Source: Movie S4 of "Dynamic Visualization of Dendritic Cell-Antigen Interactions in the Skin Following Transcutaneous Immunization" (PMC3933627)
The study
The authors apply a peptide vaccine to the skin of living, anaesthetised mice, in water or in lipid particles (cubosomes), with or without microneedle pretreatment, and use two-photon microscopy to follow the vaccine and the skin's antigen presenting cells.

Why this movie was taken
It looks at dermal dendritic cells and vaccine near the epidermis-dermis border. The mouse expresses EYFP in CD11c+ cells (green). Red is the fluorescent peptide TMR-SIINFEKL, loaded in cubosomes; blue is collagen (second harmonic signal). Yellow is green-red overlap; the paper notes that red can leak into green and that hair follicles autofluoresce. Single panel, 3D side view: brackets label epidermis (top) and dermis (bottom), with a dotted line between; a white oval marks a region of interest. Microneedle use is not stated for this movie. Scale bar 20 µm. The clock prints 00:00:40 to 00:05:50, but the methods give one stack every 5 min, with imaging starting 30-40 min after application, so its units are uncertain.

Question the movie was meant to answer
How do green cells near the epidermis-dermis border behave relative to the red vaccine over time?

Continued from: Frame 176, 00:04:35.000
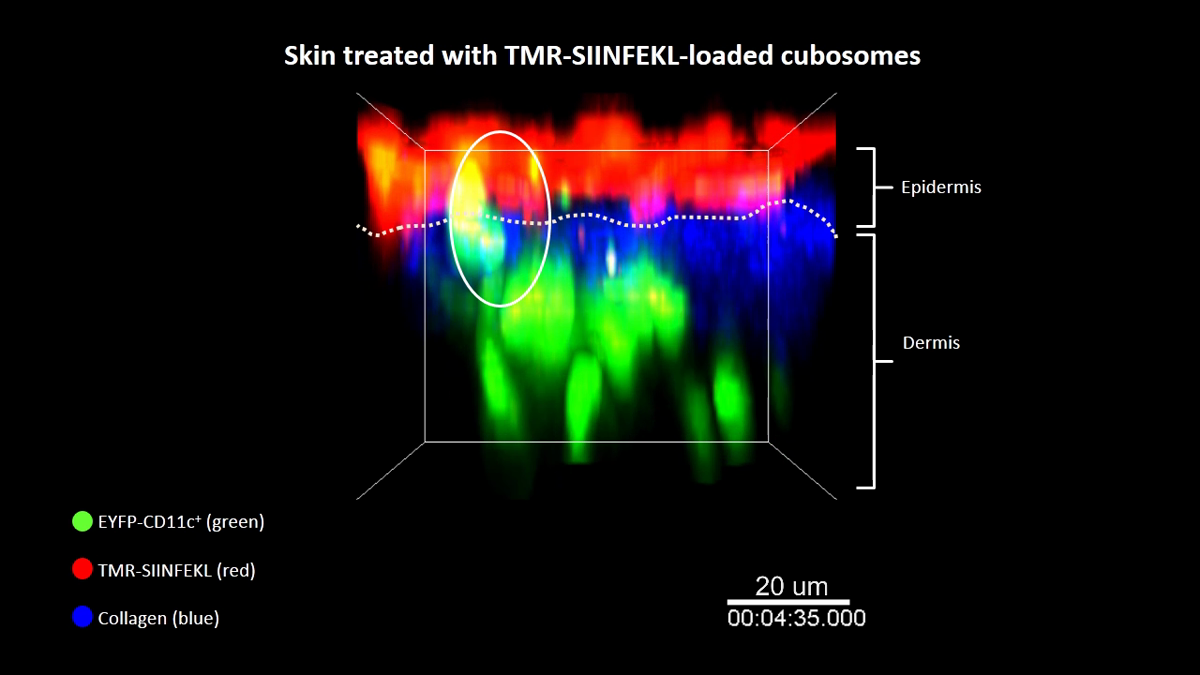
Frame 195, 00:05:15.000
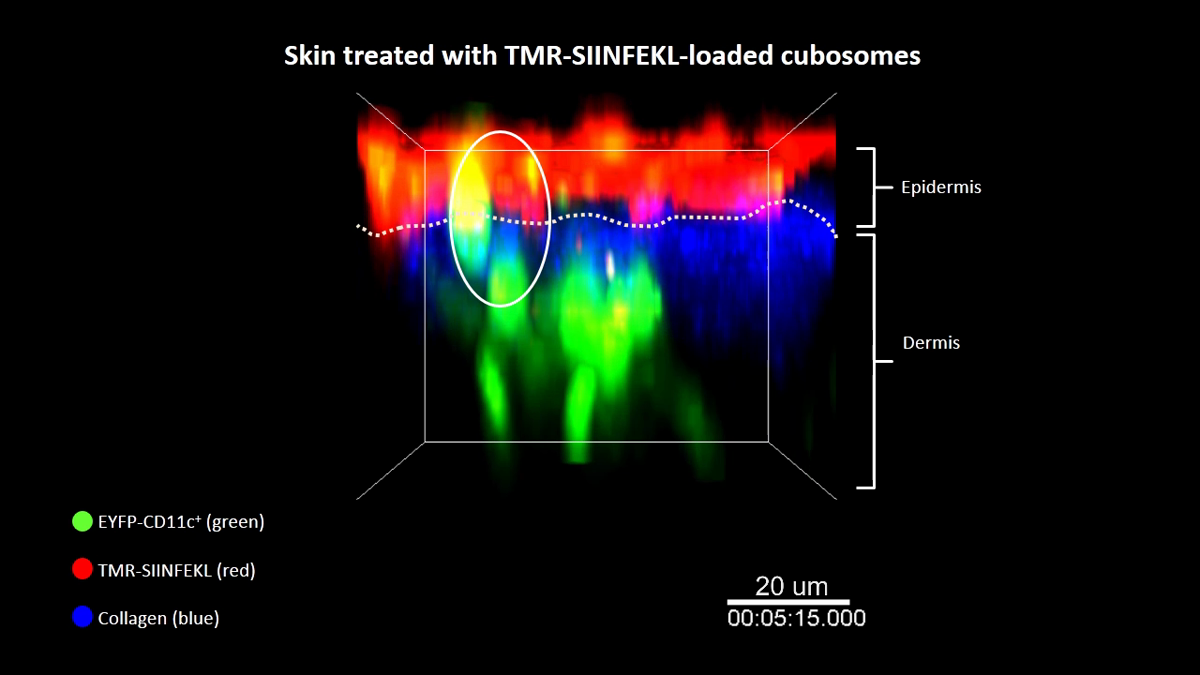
The dermal EYFP+ cells are converging into a compact cluster beneath the border. The body that had advanced away from the marked structure first stands apart, separated by a cleft at clock 04:45-04:55. It then draws back about 5 µm toward its neighbours, and its brightest, moderate TMR signal shifts the same way. Between 04:55 and 05:00 the broad central body splits: a small body stays under the marked structure while the bulk shifts toward the returning cell. The two close together by 05:10. These opposing movements, with the peptide speck and sliver stationary, favour active crawling and contraction over dermal shear. Clustering could allow cell-cell contact, but the projection may only be overlapping them.

The dermis on the far side of the cluster empties as this happens: the deep cells there fade away by 05:00, and the area with bright EYFP falls by more than 90% from 04:35. They probably leave the imaged volume, because the clustered cells stay bright.

The marked structure broadens its dermal end toward the central cells around 04:45, then retracts it by 05:00 while its epidermal overlap strengthens and the cap returns. Local probing would do this, although another epidermal overlap spot also brightens, so detection may contribute. Most peptide remains epidermal.

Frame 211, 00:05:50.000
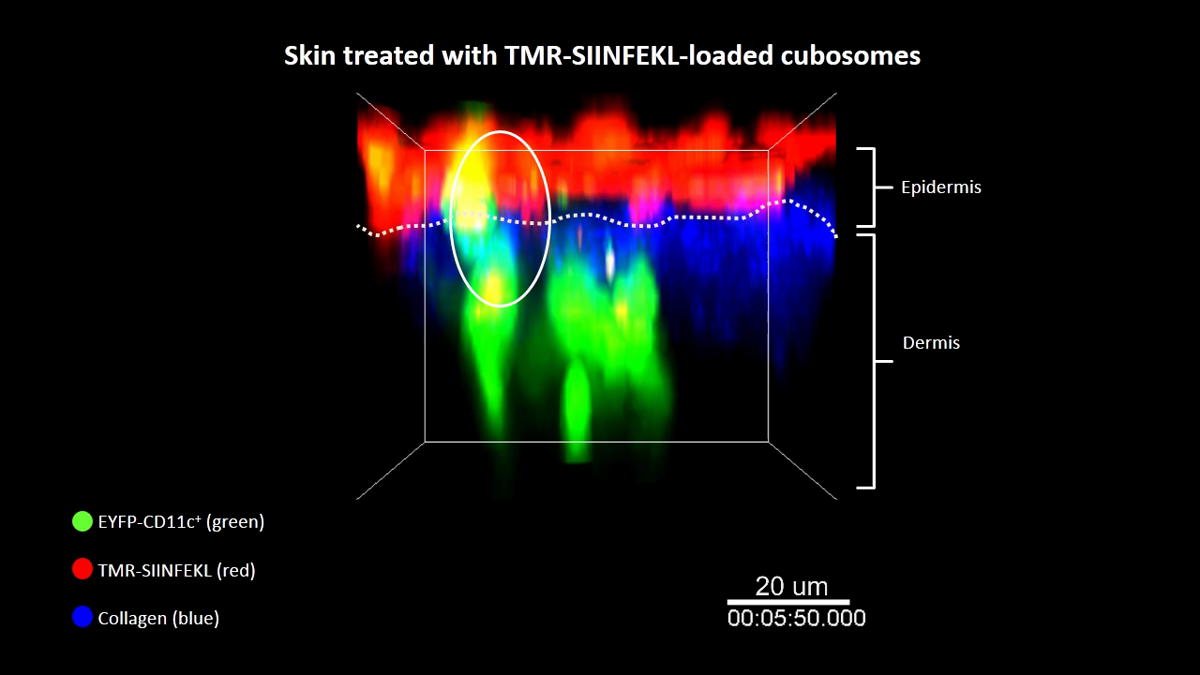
The dermal EYFP+ cells are drawing together along the border. Beneath the marked structure, a small body and a deeper slender cell, separate at clock 05:15, join by 05:30 and thicken into a tapering column by 05:50, either one cell reconnecting its parts or two overlapping. The marked structure's dermal end then broadens toward this column, closing the gap. A concentrated TMR spot, faint until 05:30, strengthens in the column's upper part by 05:40 and persists. Uptake or transfer could explain it, as could a peptide-carrying cell moving into view.

A dim deep cell steadily shifts about 7 µm inward against the central cluster, while the peptide speck and sliver stay fixed, favouring crawling.

The reported leak, TMR into EYFP, could fake EYFP in peptide-rich epidermis and would not by itself put TMR signal in dermal cells. Weak TMR signal nevertheless follows EYFP brightness in most dermal cells, so the reverse leak cannot be excluded for them. A spot this concentrated within an evenly bright column is better evidence of peptide. The movie thus supports motile, probing cells, some probably carrying peptide, while most peptide stays epidermal; engulfment remains unproven.

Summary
The epidermis retains most of the TMR-peptide, while CD11c-EYFP+ cells, probably dermal dendritic cells, move and reshape beneath it. The display is saturated there, so a modest loss of peptide could be missed. The clock shows 63 values but the tissue only 40 distinct images. At 5 minutes per stack they cover about 3 h 15 min; if the clock is really hours:minutes, they cover about 5 h.

Between 01:10 and 02:35 the cells contract, protrude and retract. The marked structure spans the border, loses most of its epidermal overlap at 02:20-02:25 and regains it by 02:35. From 03:15 to 03:45 an overlap-rich cell advances about 7 µm, a net 0.2-0.35 µm/min, and its TMR signal travels with it. It reverses around 04:10, then most of its strong TMR is lost by 04:20, so local patrolling fits better than directed migration, and it cannot be followed securely afterwards. From 04:45 cells gather into a central cluster while the dermis to one side empties, and by 05:50 a column holding concentrated TMR rises beneath the marked structure.

Before about 02:30 specks in the upper dermis shift together by several micrometres, sideways and toward the surface, so I discount small common movements as tissue drift.

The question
The movie answers this partly. The EYFP+ cells are motile, repeatedly change shape, and approach and leave peptide near the border. Frames 01:35, 03:15 and 04:20 show cells changing places around two persistent specks, neither of which is carried off. Frames 03:15-04:10 show strong TMR moving with a cell, and equally EYFP-bright neighbours have much less, suggesting carried peptide. The net pace is far below the 3.7 µm/min reported for crawling dermal dendritic cells in untreated ear skin (PMC2583051), but sparse stacks hide back-and-forth paths, so arrest cannot be inferred. The marked structure (02:05-03:15) behaves like a cell reaching into the epidermis. Its cap drifts with the tissue and dims and recovers alongside it up to 03:15, less clearly later, so blur, a linked structure and a separate source all remain possible. Bleed-through into EYFP and axial blur leave its epidermal part uncertain. Uptake and net recruitment toward the vaccine are not established. The on-screen title names cubosomes without microneedles, unlike the companion microneedle movie, so this skin was probably unpierced, but it offers no test of a microneedle effect.

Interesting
One deep EYFP+ cell keeps its place below the central group throughout while its neighbours move. An arrested dendritic cell is the likelier reading: in CD11c-YFP skin, macrophage-like dermal cells were about 50 times dimmer than dendritic cells, and a microbial danger signal stopped more than half of dermal dendritic cells (PMC2583051). I am confident it stays put but unsure what it is, as the volume edge cuts it off. Deeper stacks and later CD64/MHC II staining would test this.

A small sliver with overlapping signals seems to appear behind the overlap-rich cell by 03:45. Its spacing from the inner speck matches the outer speck present from 00:40, so it was probably hidden by the cell and uncovered rather than shed. Confidence is moderate, because it is lost in projection from 01:40 to about 02:50. It could be a peptide aggregate or autofluorescent matrix debris that cells cross without clearing. Single optical sections and spectral unmixing would help.

EYFP+ cells largely vanish from the dermis to one side of the central cluster, mostly between 04:20 and 05:00. Local clustering, exit toward lymphatics or loss from the volume could explain this. I am confident of the depletion, but not its cause. Wider fields with labelled lymphatics, vehicle controls and CCR7-deficient cells would separate these.

